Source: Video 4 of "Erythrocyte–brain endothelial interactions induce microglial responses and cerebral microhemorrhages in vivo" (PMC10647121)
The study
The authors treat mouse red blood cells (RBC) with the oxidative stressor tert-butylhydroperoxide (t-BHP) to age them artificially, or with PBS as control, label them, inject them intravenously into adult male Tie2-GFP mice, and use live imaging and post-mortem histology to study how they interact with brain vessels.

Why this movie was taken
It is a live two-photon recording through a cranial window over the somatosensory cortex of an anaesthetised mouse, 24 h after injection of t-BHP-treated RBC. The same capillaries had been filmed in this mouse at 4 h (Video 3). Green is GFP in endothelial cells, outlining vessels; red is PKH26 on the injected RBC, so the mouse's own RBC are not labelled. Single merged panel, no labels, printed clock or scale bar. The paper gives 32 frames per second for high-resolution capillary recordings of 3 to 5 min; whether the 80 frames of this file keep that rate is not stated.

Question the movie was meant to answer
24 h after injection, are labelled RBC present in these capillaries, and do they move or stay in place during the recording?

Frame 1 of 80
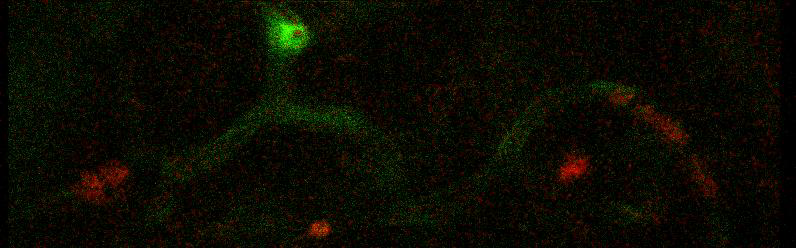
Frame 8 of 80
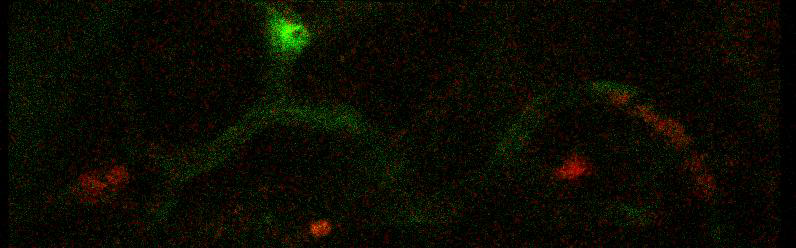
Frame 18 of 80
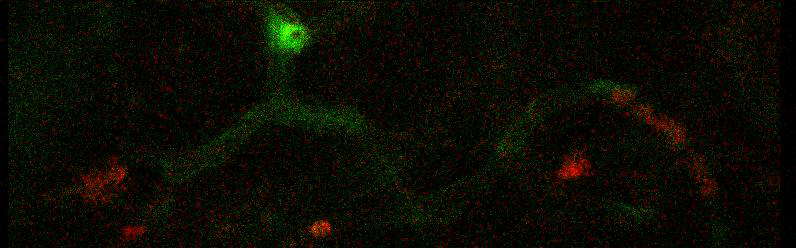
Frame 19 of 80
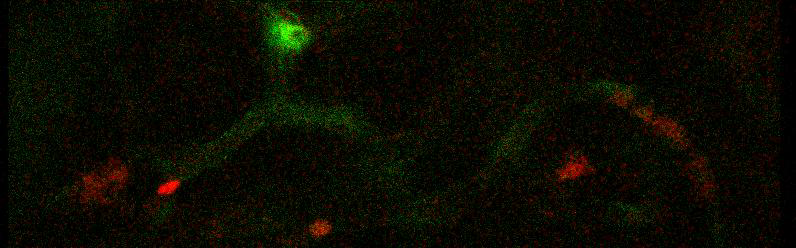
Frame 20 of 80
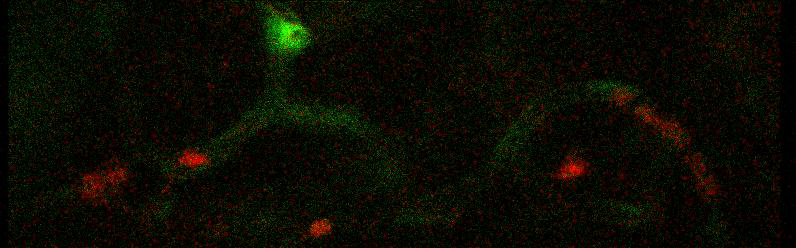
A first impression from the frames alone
Held bodies carry signal in the GFP channel that passing cells largely lack. Seen in frames: the small body below the fork and the file's segments look mixed in PKH26 and GFP-channel signal. The passing cells look almost purely PKH26 even inside GFP-lined branches, where endothelium above and below should also add GFP. Known: oxidative breakdown of haemoglobin can yield fluorescent haem products, and phagocytes accumulate autofluorescent material. Inference: held bodies may be degrading red cells, cells covered by endothelium, or dye inside another cell, so this channel ratio might separate cells being cleared from intact ones. The small body has no clear vessel wall, which makes simple wall overlap a weaker explanation for it.

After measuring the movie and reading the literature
Some stuck red cells glow green; passing ones don't
Some labelled red blood cells stuck in mouse brain capillaries carry extra green-channel light that passing cells do not add, but two of two briefly stuck untreated cells also showed it and lost it within a few frames, so it is not by itself a sign of breakdown or clearance; its cause is untested.

The main weakness first: my held and passing ratios use different backgrounds. Held bodies were set against nearby tissue, so vessel GFP stays in; passing cells were set against their own empty pixels, so it is removed. In two PBS cells measured both ways, the tissue method gave 0.19 and 0.21 and the own-pixel method about 0.07 and 0.05-0.11. The like-for-like measurement of passing cells was not run.

With that limit, the reader's observation is partly right. In the main movie, 6 of 6 held bodies exceed the simulated JPEG ceiling of 0.054, but one (x573, 0.075) only narrowly. Passing cells add almost no green to the vessel they cross (0.008 over 21 detections, mostly two cells), and the same holds in 4 of 4 other movies with passing cells. Fixed dye bleed-through is therefore excluded. The two sites the reader named hold best: arch green is higher on segments than in 2 of 2 gaps, and the small body has a compact green blob, although it lies in line with a faint GFP vessel.

The interpretation as a marker of cells being cleared is not supported. In the PBS control at 1 h, 2 of 2 held cells carried green excess and lost it. Cell A went from 0.0 to 8.8 units at frames 10-11 with red and position unchanged, and lost most of it as it began to slide. Cell B dropped from 7.0 to 1.2 at frames 43-45 while still in place and equally red. The signal therefore needs neither oxidative treatment nor a day of degradation. Degradation in a particular t-BHP body is not excluded.

The cause is untested. Red-cell fluorescence is plausible: the same group saw green autofluorescence in PBS- and t-BHP-treated cells (PMC6135875), and the small body's green fades faster than endothelial GFP. But only 3 of 6 bodies in the main movie and 3 of 6 in Video 3 fade by 10% or more; cells A and B were dark for 9 and 15 held frames; no clear switch was found in five t-BHP movies; and Cy3 only bleached in the photoconversion study. Endothelial overlap is as likely.

The source paper reads such overlap as endothelial co-localisation; Figs 1-3 were viewed, while supplementary Figures S1-S2 could not be displayed. What is left as new is a fast on/off green state in two held control cells of one movie, enough for a caution about red-green overlap, not for a mechanism.

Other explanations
(1) Endothelial GFP above, below or wrapped round the held cell, 40%. For: the ring method retains it; it accounts for over half the ring ratio in the PBS cells; ratios are highest in GFP-rich vessels of Video 3 (three bodies 0.31-0.37). Against: two PBS cells switched without movement or red change, the arch green dips in the gaps, and the small body fades faster than GFP, though most bodies give no such contrast.
(2) Haem breakdown, clearance or dye inside a phagocyte, 10%. Against as a general marker: present in 2 of 2 held PBS cells at 1 h and reversible; Video 3 at 4 h is not lower than 24 h. Not tested for individual bodies such as the small round one.
(3) Fixed PKH26 bleed-through or display scaling, under 3%: passing cells are near zero in 4 of 4 movies.
(4) JPEG colour coding as the main cause, 4%: simulated 0.016-0.054. It could make up much of x573 (0.075), and part of the PBS excess in ratio terms (0.05-0.07), but not the change of A from 0.0 to 8.8 at equal red.
(5) Superposed unlabelled object or unknown, 3%.

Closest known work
Nearest: PMC6135875 (opened by passages; same group, 2018) states that both PBS- and t-BHP-RBC autofluoresce green in vitro. Same: green from RBC regardless of treatment. Left as new: an in vivo on/off change in two held PBS cells at constant red, and no added green from passing cells.
PMC4814926 (opened by passages): two-photon conversion of cyanine dyes to bluer products, irreversible, later bleaching; 810 nm, dyes in solution; PKH26 not found in the passages read, and Cy3 only bleached, which counts against conversion here.
PMC11543600 (opened by passages): dye photoblueing as an artefact; not PKH26 on RBC.
PMC5430894 (opened by passages): two-photon haemoglobin autofluorescence in RBC; it cites Soret-band emission, which is not obviously this green band.
PMC10647121 (source, opened): overlap read as endothelial adhesion.
PMC3753322 (DiR photoconversion), PMC8365766 and PMC11959998 (endothelial erythrophagocytosis): search entries only, checks.

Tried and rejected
Sequential-channel ghost: none seen. Temporal averaging of green in the main movie: noise autocorrelation about 0; in Video 1 it is 0.07 for green and 0.3 for red in the tested region, which also contains moving labelled cells. Inter-frame codec drift: no GOP pattern or identical blocks in the visible output (printout was cut before Videos 5 and 8). Chroma coding simulated. Dwell-time build-up alone rejected by dark held periods. Search for switches in t-BHP movies: none clear. Faster-than-GFP fading as a general feature: not upheld (3 of 6 and 3 of 6 bodies). Not run: passing cells by the same ring method, which is the missing like-for-like test. A check failed and was repeated as a check. Detections count the same cell in several frames.

